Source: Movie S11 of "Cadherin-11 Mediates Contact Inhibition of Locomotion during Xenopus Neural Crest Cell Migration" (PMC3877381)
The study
The authors take cranial neural crest (CNC) from Xenopus laevis embryos and test what the adhesion molecule cadherin-11, Wnt/PCP signalling and the small GTPase RhoA do in CNC migration and in contact inhibition of locomotion, the change in a cell's movement after it meets another cell. They use grafts in embryos, explants and single cells in culture.

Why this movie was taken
It is an explant confrontation assay, in which two CNC explants are placed side by side in vitro and filmed. The green explant is wildtype, labelled with the membrane marker GAP43-GFP. The red explant is labelled with GAP43-mcherry and also carries dominant negative RhoA (dn-RhoA), used to block RhoA activity. Yellow marks where red and green signals overlap. Single panel, spinning disc confocal, 10x objective, one image every 3 min; the printed clock runs from 0 to 4 h 42 min. Scale bar 50 µm.

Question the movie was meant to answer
How do the two explants behave towards each other, at their border and elsewhere, when RhoA is blocked in one of them?

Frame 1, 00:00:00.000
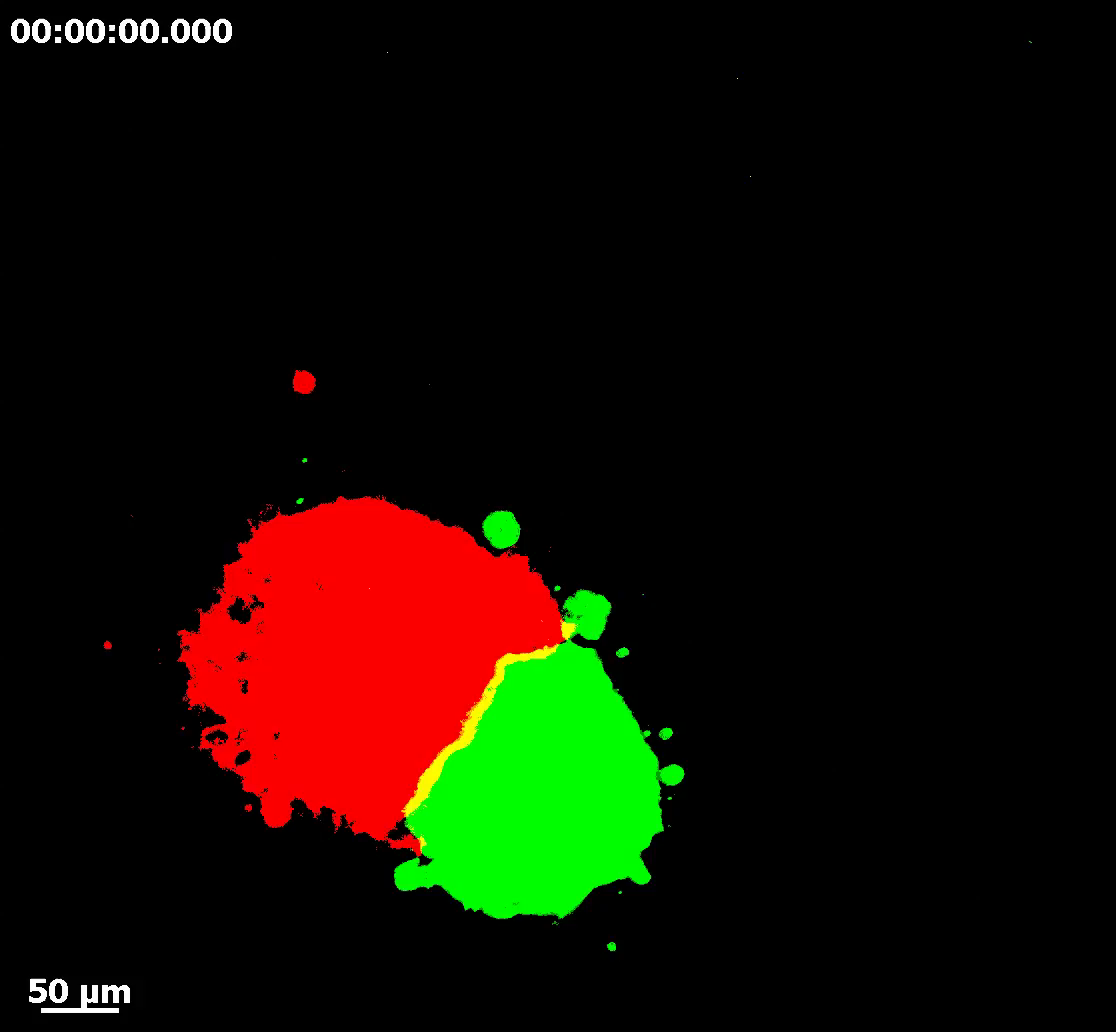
Two pieces of cranial neural crest, a wildtype explant (GAP43-GFP) and one carrying dn-RhoA (GAP43-mCherry), already meet along a continuous border, each a compact sheet with few cells outside it. In the embryo, these cells leave the neural folds and migrate ventrally as cohesive streams. From other work, contact inhibition of locomotion helps direct them: when two cells touch, cadherin contacts and Wnt/PCP signalling activate RhoA at the contact, protrusions there collapse through actomyosin contraction, and the cells repolarise towards free space, where Rac drives new protrusions. Wildtype explants therefore tend not to invade each other. Blocking RhoA in one partner tests whether its cells still recognise and respect that border, and whether they can still spread and disperse elsewhere.

At this starting point the populations are unmixed: the overlap is a strip roughly 10 µm wide, less than one of the rounded loose cells nearby, so it probably reflects cell edges touching or slightly overlapping. Away from the border, the dn-RhoA explant has a ragged, gapped margin on its far side, suggesting that cells there have begun to spread or loosen, whereas the wildtype margin is smoother, with a few rounded cells or fragments around it. The saturated membrane signal hides individual cells inside both explants.

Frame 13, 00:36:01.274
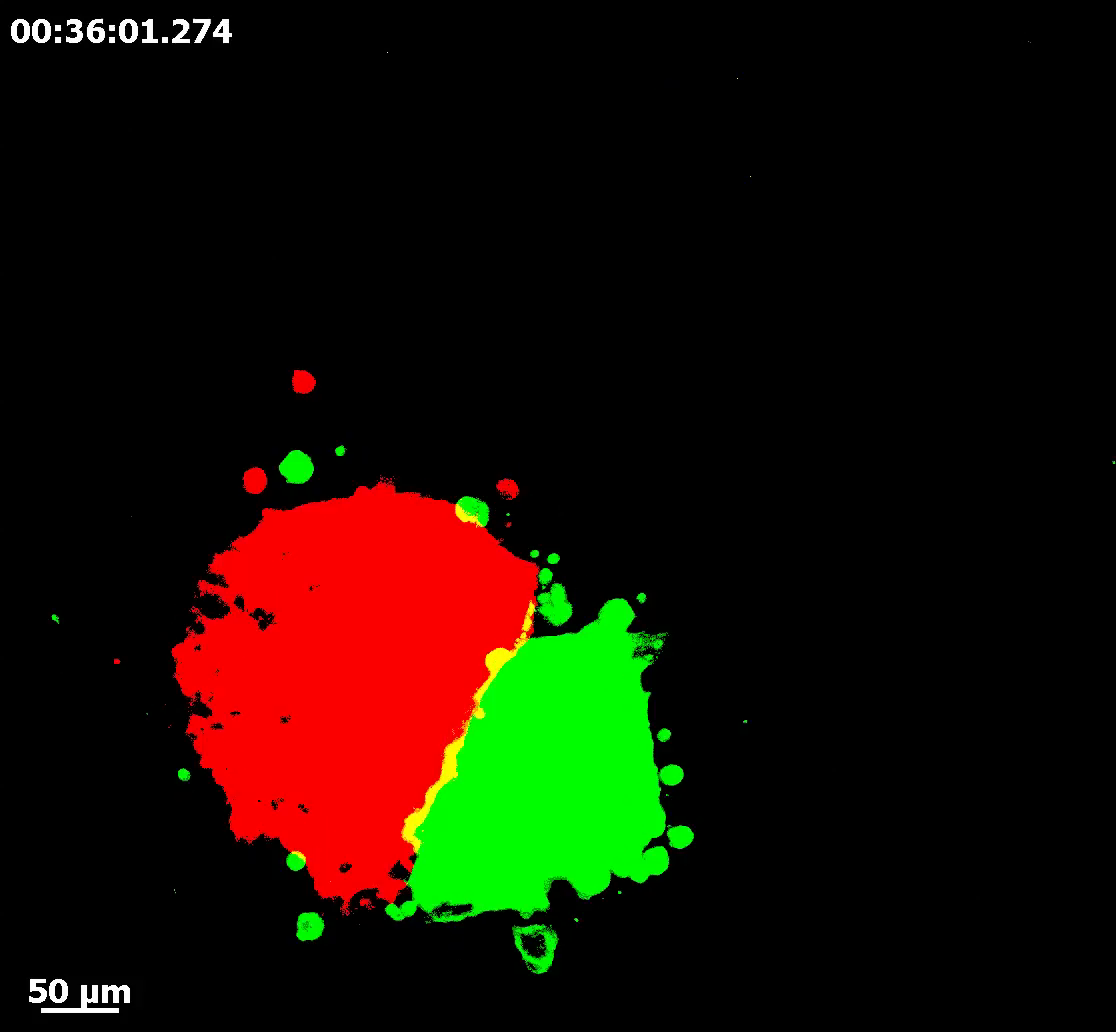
The wildtype explant has begun to spread at its free edges. Its smooth far margin roughens within about 12-18 min, sending out thin lamella-like sheets, and a flattened cell outlined by GAP43-GFP emerges there and is separated from the explant by 36 min. The corner at the upper end of the border also widens into free space. Rac-driven protrusion away from contacts probably underlies this.

The dn-RhoA cells also advance, by about 40-50 µm along the margin beside the lower end of the border, while their far margin stays gapped and barely moves outward. Lowering RhoA activity has therefore not stopped spreading.

The border has straightened and its overlap strip has become beaded, with local bulges, but neither population has penetrated deeply. The bulges could be small protrusions crossing the contact or rounded cells lying over it, so they are not yet evidence of invasion. The rounded wildtype cells along the dn-RhoA margin are probably loosely attached rather than migrating.

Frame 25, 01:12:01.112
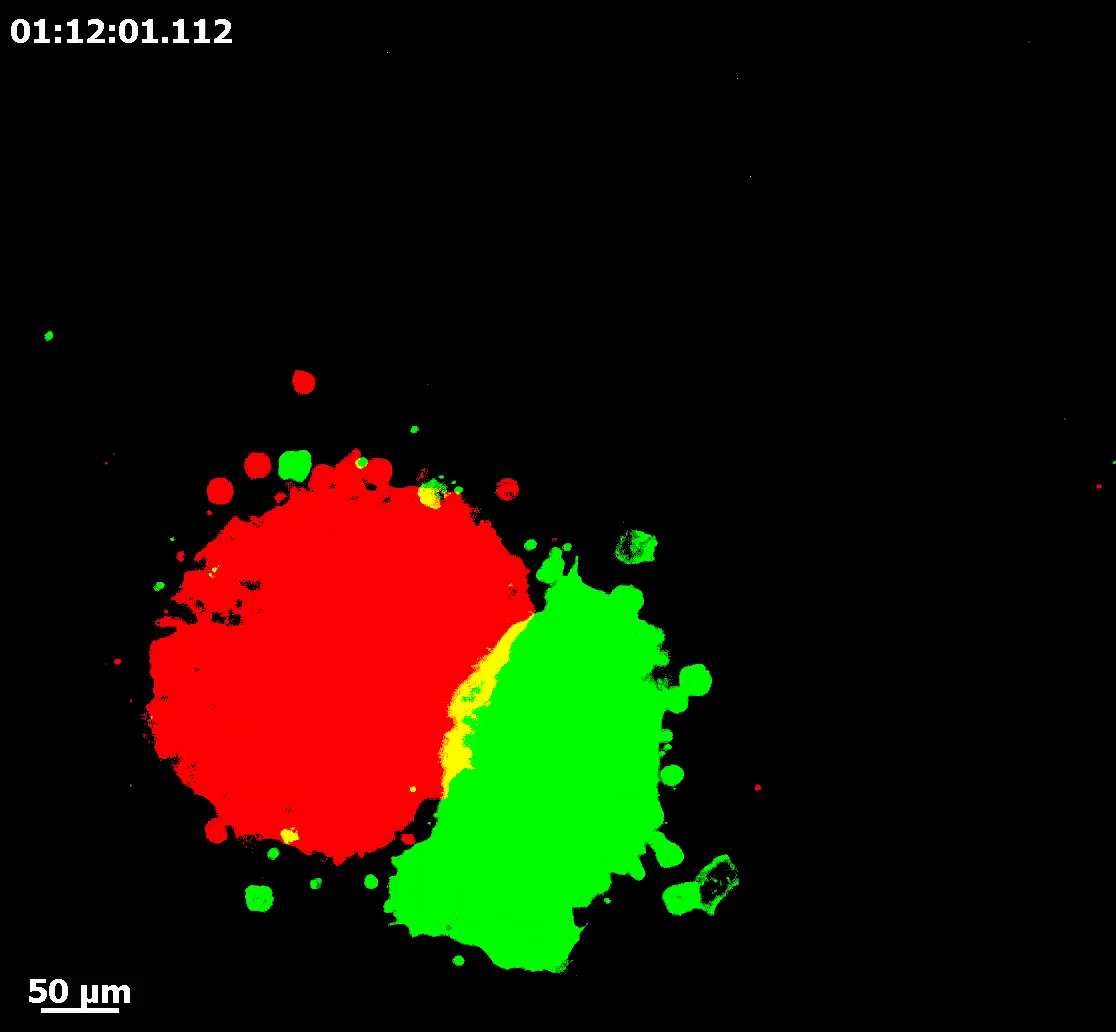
The wildtype explant is now extending mainly along its free edges on either side of the shared border, as expected if contact steers protrusion toward free space. Its lower end advances about 35 µm and its upper corner also pushes outward. Flattened wildtype cells separate at both ends; what appears to be the single cell seen earlier travels roughly 100 µm along the margin, about 3 µm/min.

The dn-RhoA explant rounds up instead. Its lower margin withdraws about 30 µm, mostly by 48 min, opening a cleft and shortening the border, so the advance I noted earlier was not sustained. Its far margin fills gaps and creeps outward by about 15-20 µm, while rounded cells gather at its edge without migrating away.

Along the remaining contact, the overlap widens from about 10 to 15-20 µm, starting around 48 min. Edges there are probably sliding over each other, consistent with weaker protrusion collapse when one partner lacks RhoA activity. The overlap is still only about one cell wide, and which population lies on top cannot be told, so invasion remains unproven.

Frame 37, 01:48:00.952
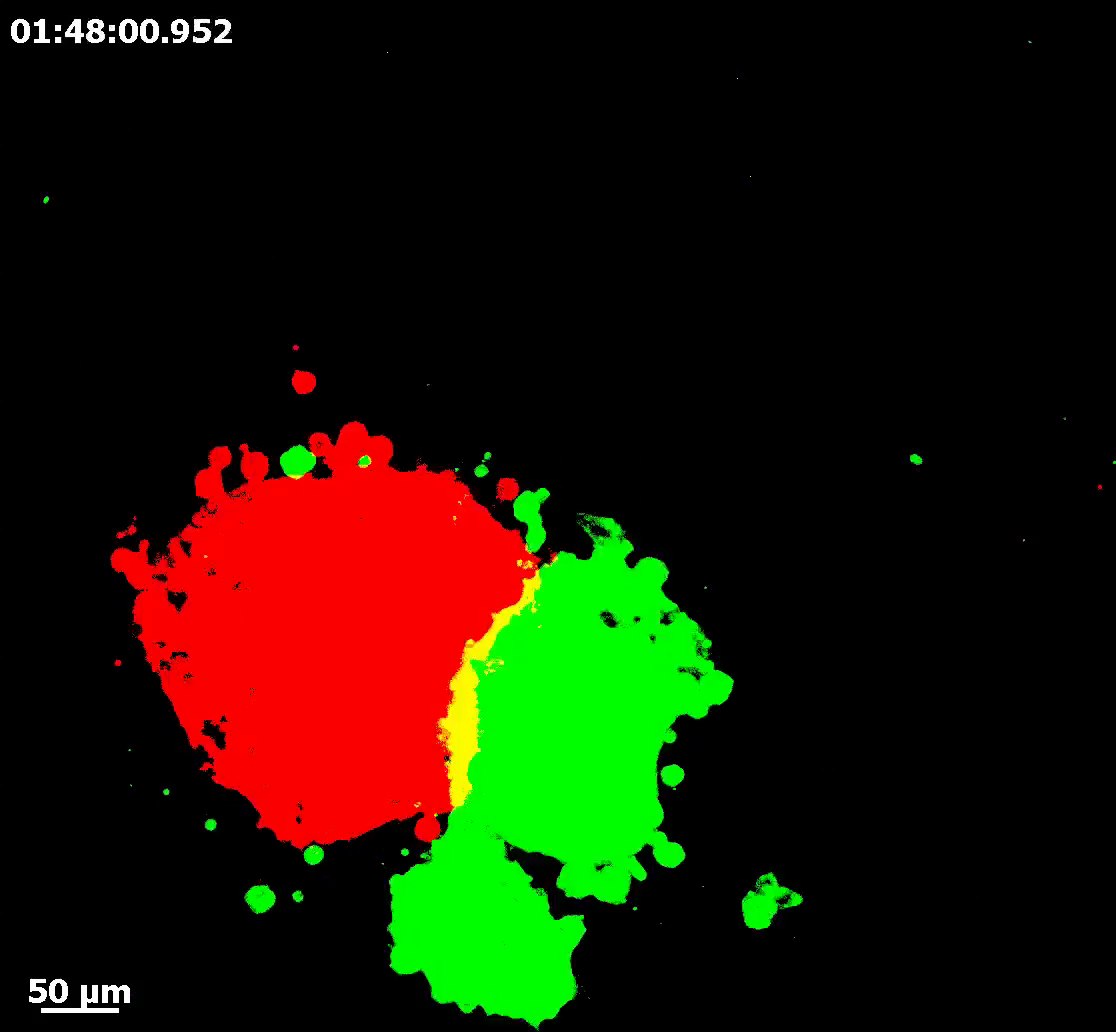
The wildtype explant is starting to break up as its cells pull outward. Its lower lobe advances about another 35 µm, then within the last 6 min a cleft opens from an existing notch, leaving only a neck beside the border. Slow advance followed by fast splitting suggests that traction builds until cell-cell contacts give way. The outer flank also spreads by about 40 µm, and small gaps there suggest thinning or loosening. The two detached wildtype cells move about 50 µm, mostly in the first 12 min, then stall while still touching, so contact does not always separate them.

The dn-RhoA explant changes shape more than it disperses: its upper far edge extends about 20 µm while its lower far flank withdraws similarly. Gaps persist there, so the filling I noted earlier did not last.

The border lengthens at its upper end and bends, but the overlap stays about 10-20 µm wide. The two populations may be sliding or deforming against each other, yet deep mixing is still not visible despite the dn-RhoA.

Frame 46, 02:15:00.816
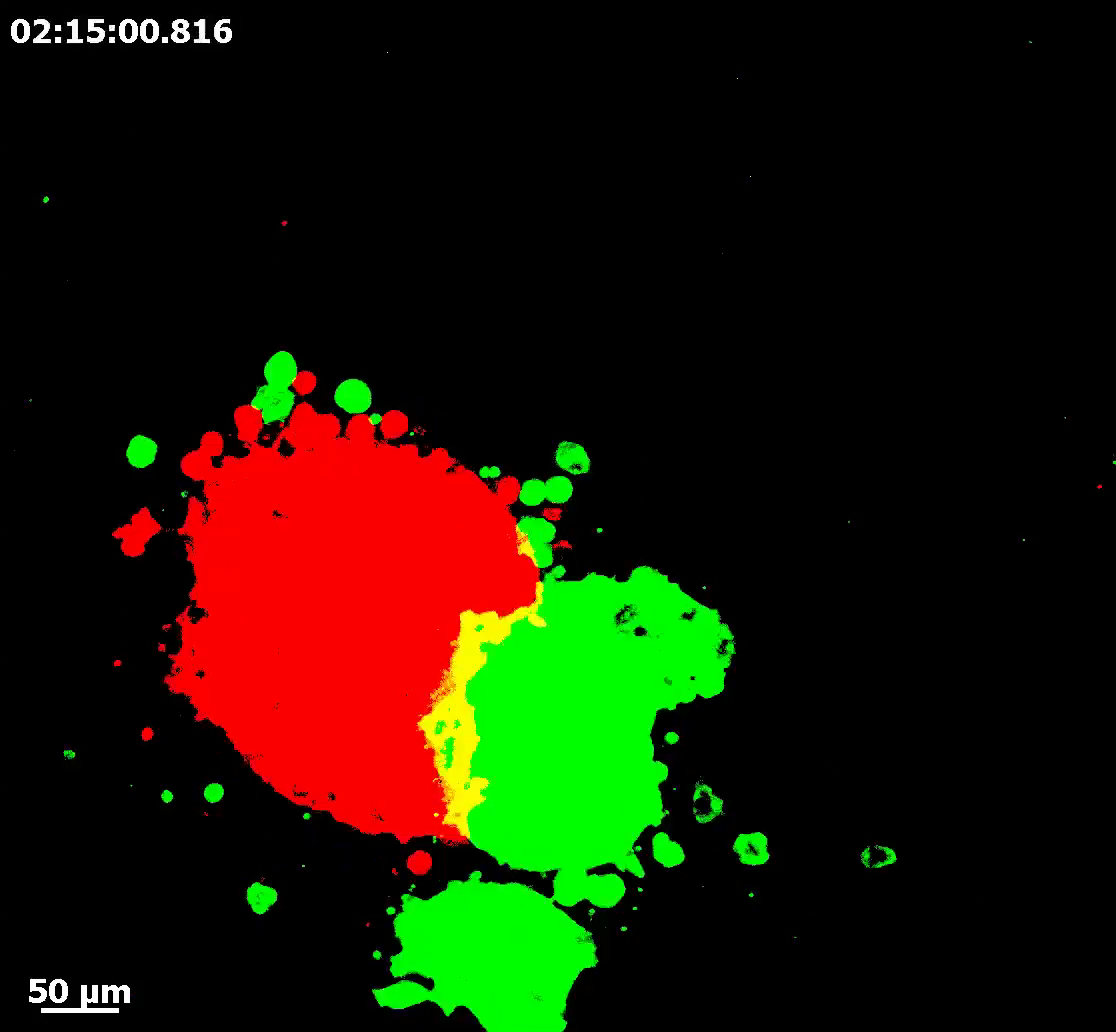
The wildtype explant now splits. The neck beside the border thins within about 6 min, and by the end a gap of roughly 10 µm separates the lower lobe from the main sheet. The detached wildtype pair, which had stalled in contact, elongates until only a thin link remains, then separates after about 02:06 to roughly 80 µm apart as both cells move away. That delayed repulsion is what contact inhibition predicts. A third cell emerges near the same flank.

The dn-RhoA explant compacts instead: its far flank and lower corner withdraw about 20-30 µm, leaving a small cluster stranded, while its upper edge creeps outward. Reduced RhoA activity has therefore not removed all cohesion or tension; inhibition may be partial. Rounded GFP-positive cells collect along its upper and far margins between 01:54 and 02:12. They turn up full-sized from one image to the next and shift 30-40 µm between images, so they are probably loose cells settling or rolling in rather than cells that crawled through the sheet.

At the border, the overlap widens to about 35 µm in places. GAP43-GFP reaches about 5-15 µm farther into the dn-RhoA side, and GAP43-mCherry also extends into former wildtype-only ground, so both populations contribute. This exceeds one cell width locally and suggests interpenetration by cells or protrusions, though overlying layers remain possible.

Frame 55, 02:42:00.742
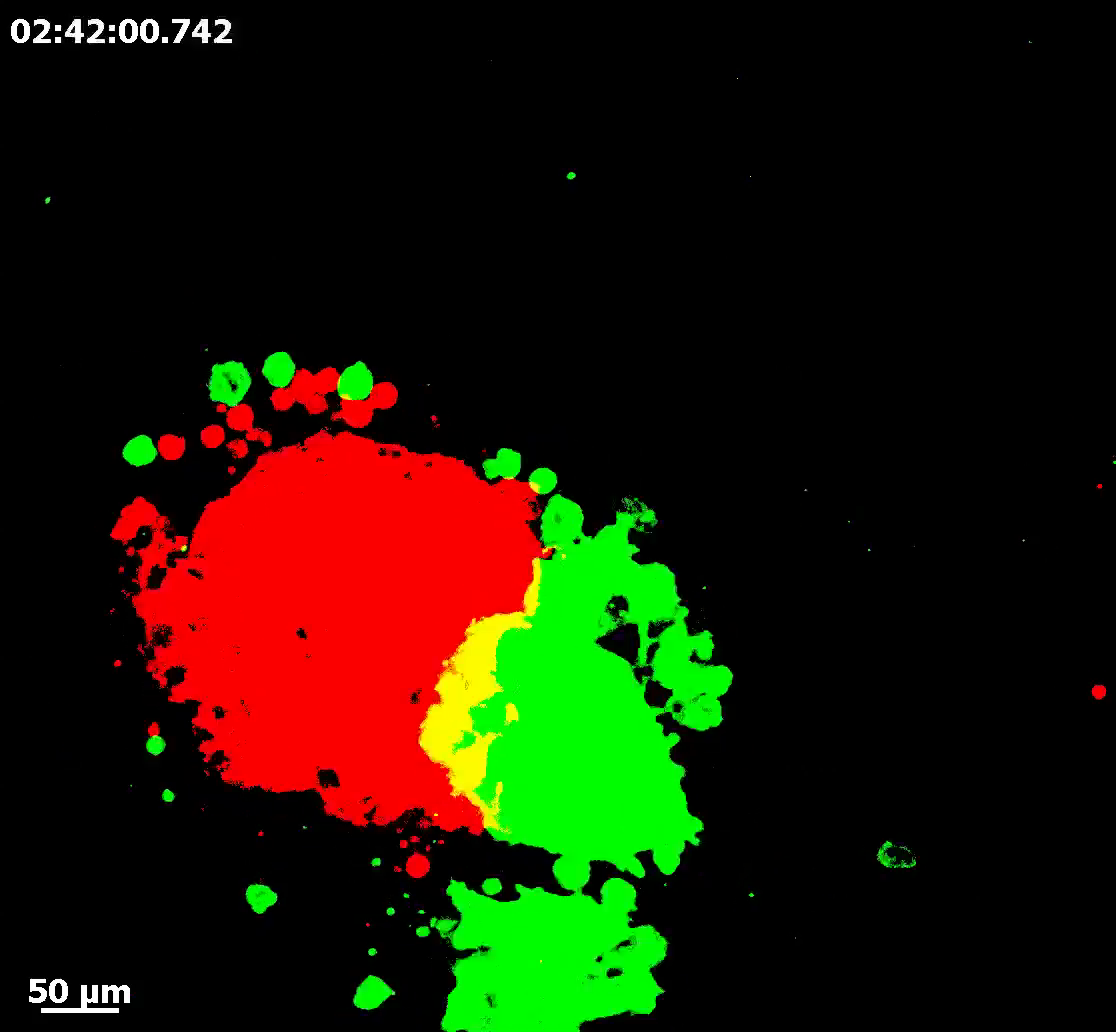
The two populations now interlock more deeply along their border. The overlap zone averages about 25 µm and reaches about 40-50 µm at its widest, but its front on the dn-RhoA side barely advances. Instead, GAP43-mCherry reaches into the wildtype side by 02:24, as a finger that curls around a wildtype-only patch and is only partly retained later, so dn-RhoA cells or protrusions now make most of the new overlap. Weak RhoA-driven collapse at contacts could permit this, though layering remains possible. The paper's wildtype-wildtype pair also widens its border, to about 17 µm by this time, so the excess here is modest.

The wildtype sheet loosens: its upper lobe spreads about 35 µm into free space, and gaps open between its cells, mostly after 02:36. Two detached cells meet at 02:27 and, instead of repelling each other, stay joined and rejoin the flank by 02:36, so dispersal is reversible and contact does not always separate cells. The split lower lobe touches the main sheet again, then mostly separates, shifting away from the dn-RhoA explant.

The dn-RhoA explant reverses its compaction, spreading about 20 µm along its gapped far flank and regaining its stranded cluster, while its upper margin withdraws, leaving rounded cells behind.

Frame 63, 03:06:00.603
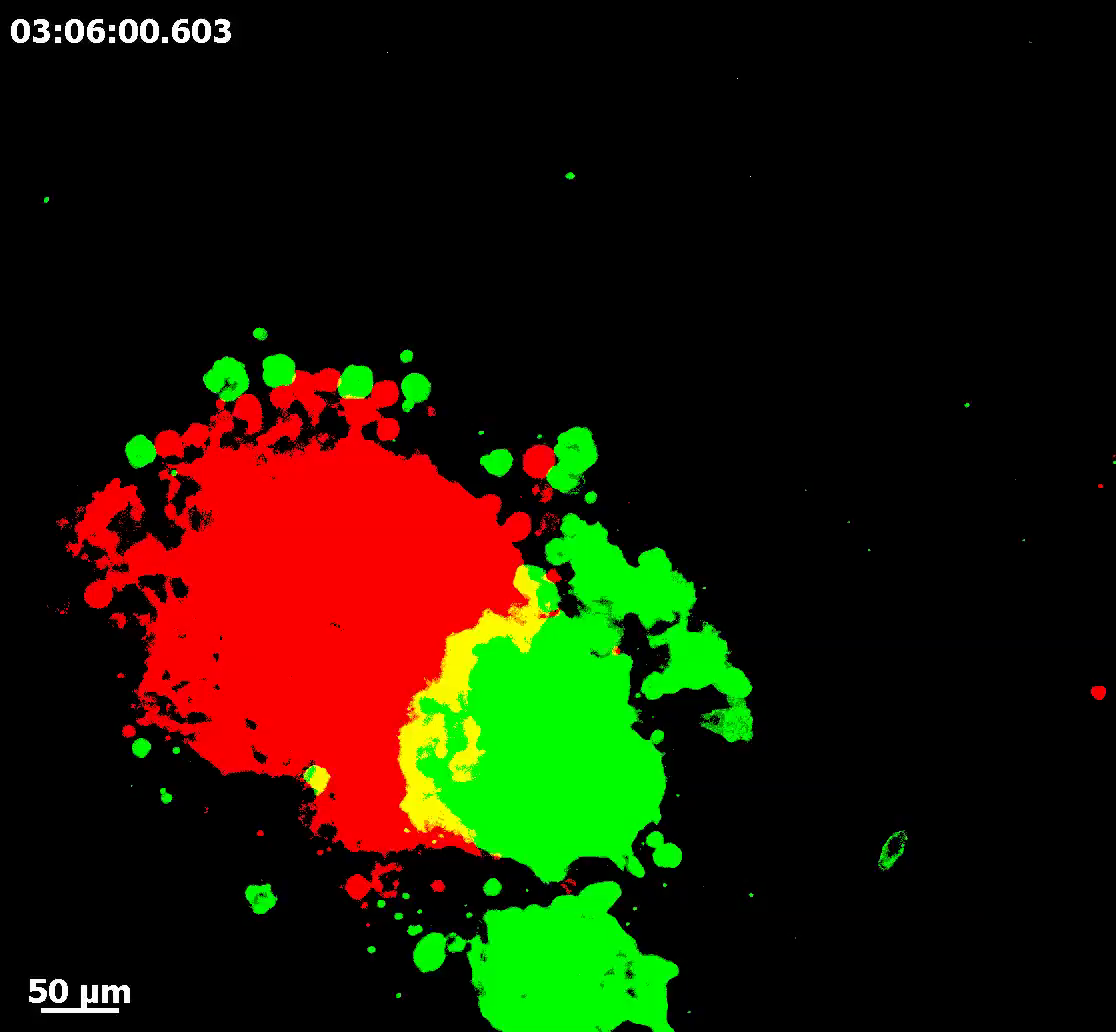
The wildtype explant now divides its behaviour. Cells on its free flank peel away, the gaps there merging into a long cleft by about 02:51, and by the end they form a loose chain almost separated from the core. A few cells leave its upper end by 03:03. The core rounds up, its lower outer edge withdrawing about 20 µm, probably as tension is released.

At the border, the core and overlap front shift into the dn-RhoA side by about 5-10 µm in the upper part and 20-35 µm near the lower end. The overlap still encloses wildtype-only patches, so interlocking persists. Weak RhoA-driven repulsion probably permits this, although the core's shift could simply deform the neighbour. Just below the border, the dn-RhoA margin meanwhile spreads about 20 µm outward, so its cells are displaced sideways as well as overlapped. A GFP-positive spot appearing within the dn-RhoA lower margin cannot be traced to the border and may be a cell or fragment.

The dn-RhoA upper shoulder withdraws about 30 µm, parting from the wildtype chain after 02:57. Its far upper corner spreads about 25-30 µm and becomes gapped, suggesting loosening without much single-cell dispersal.

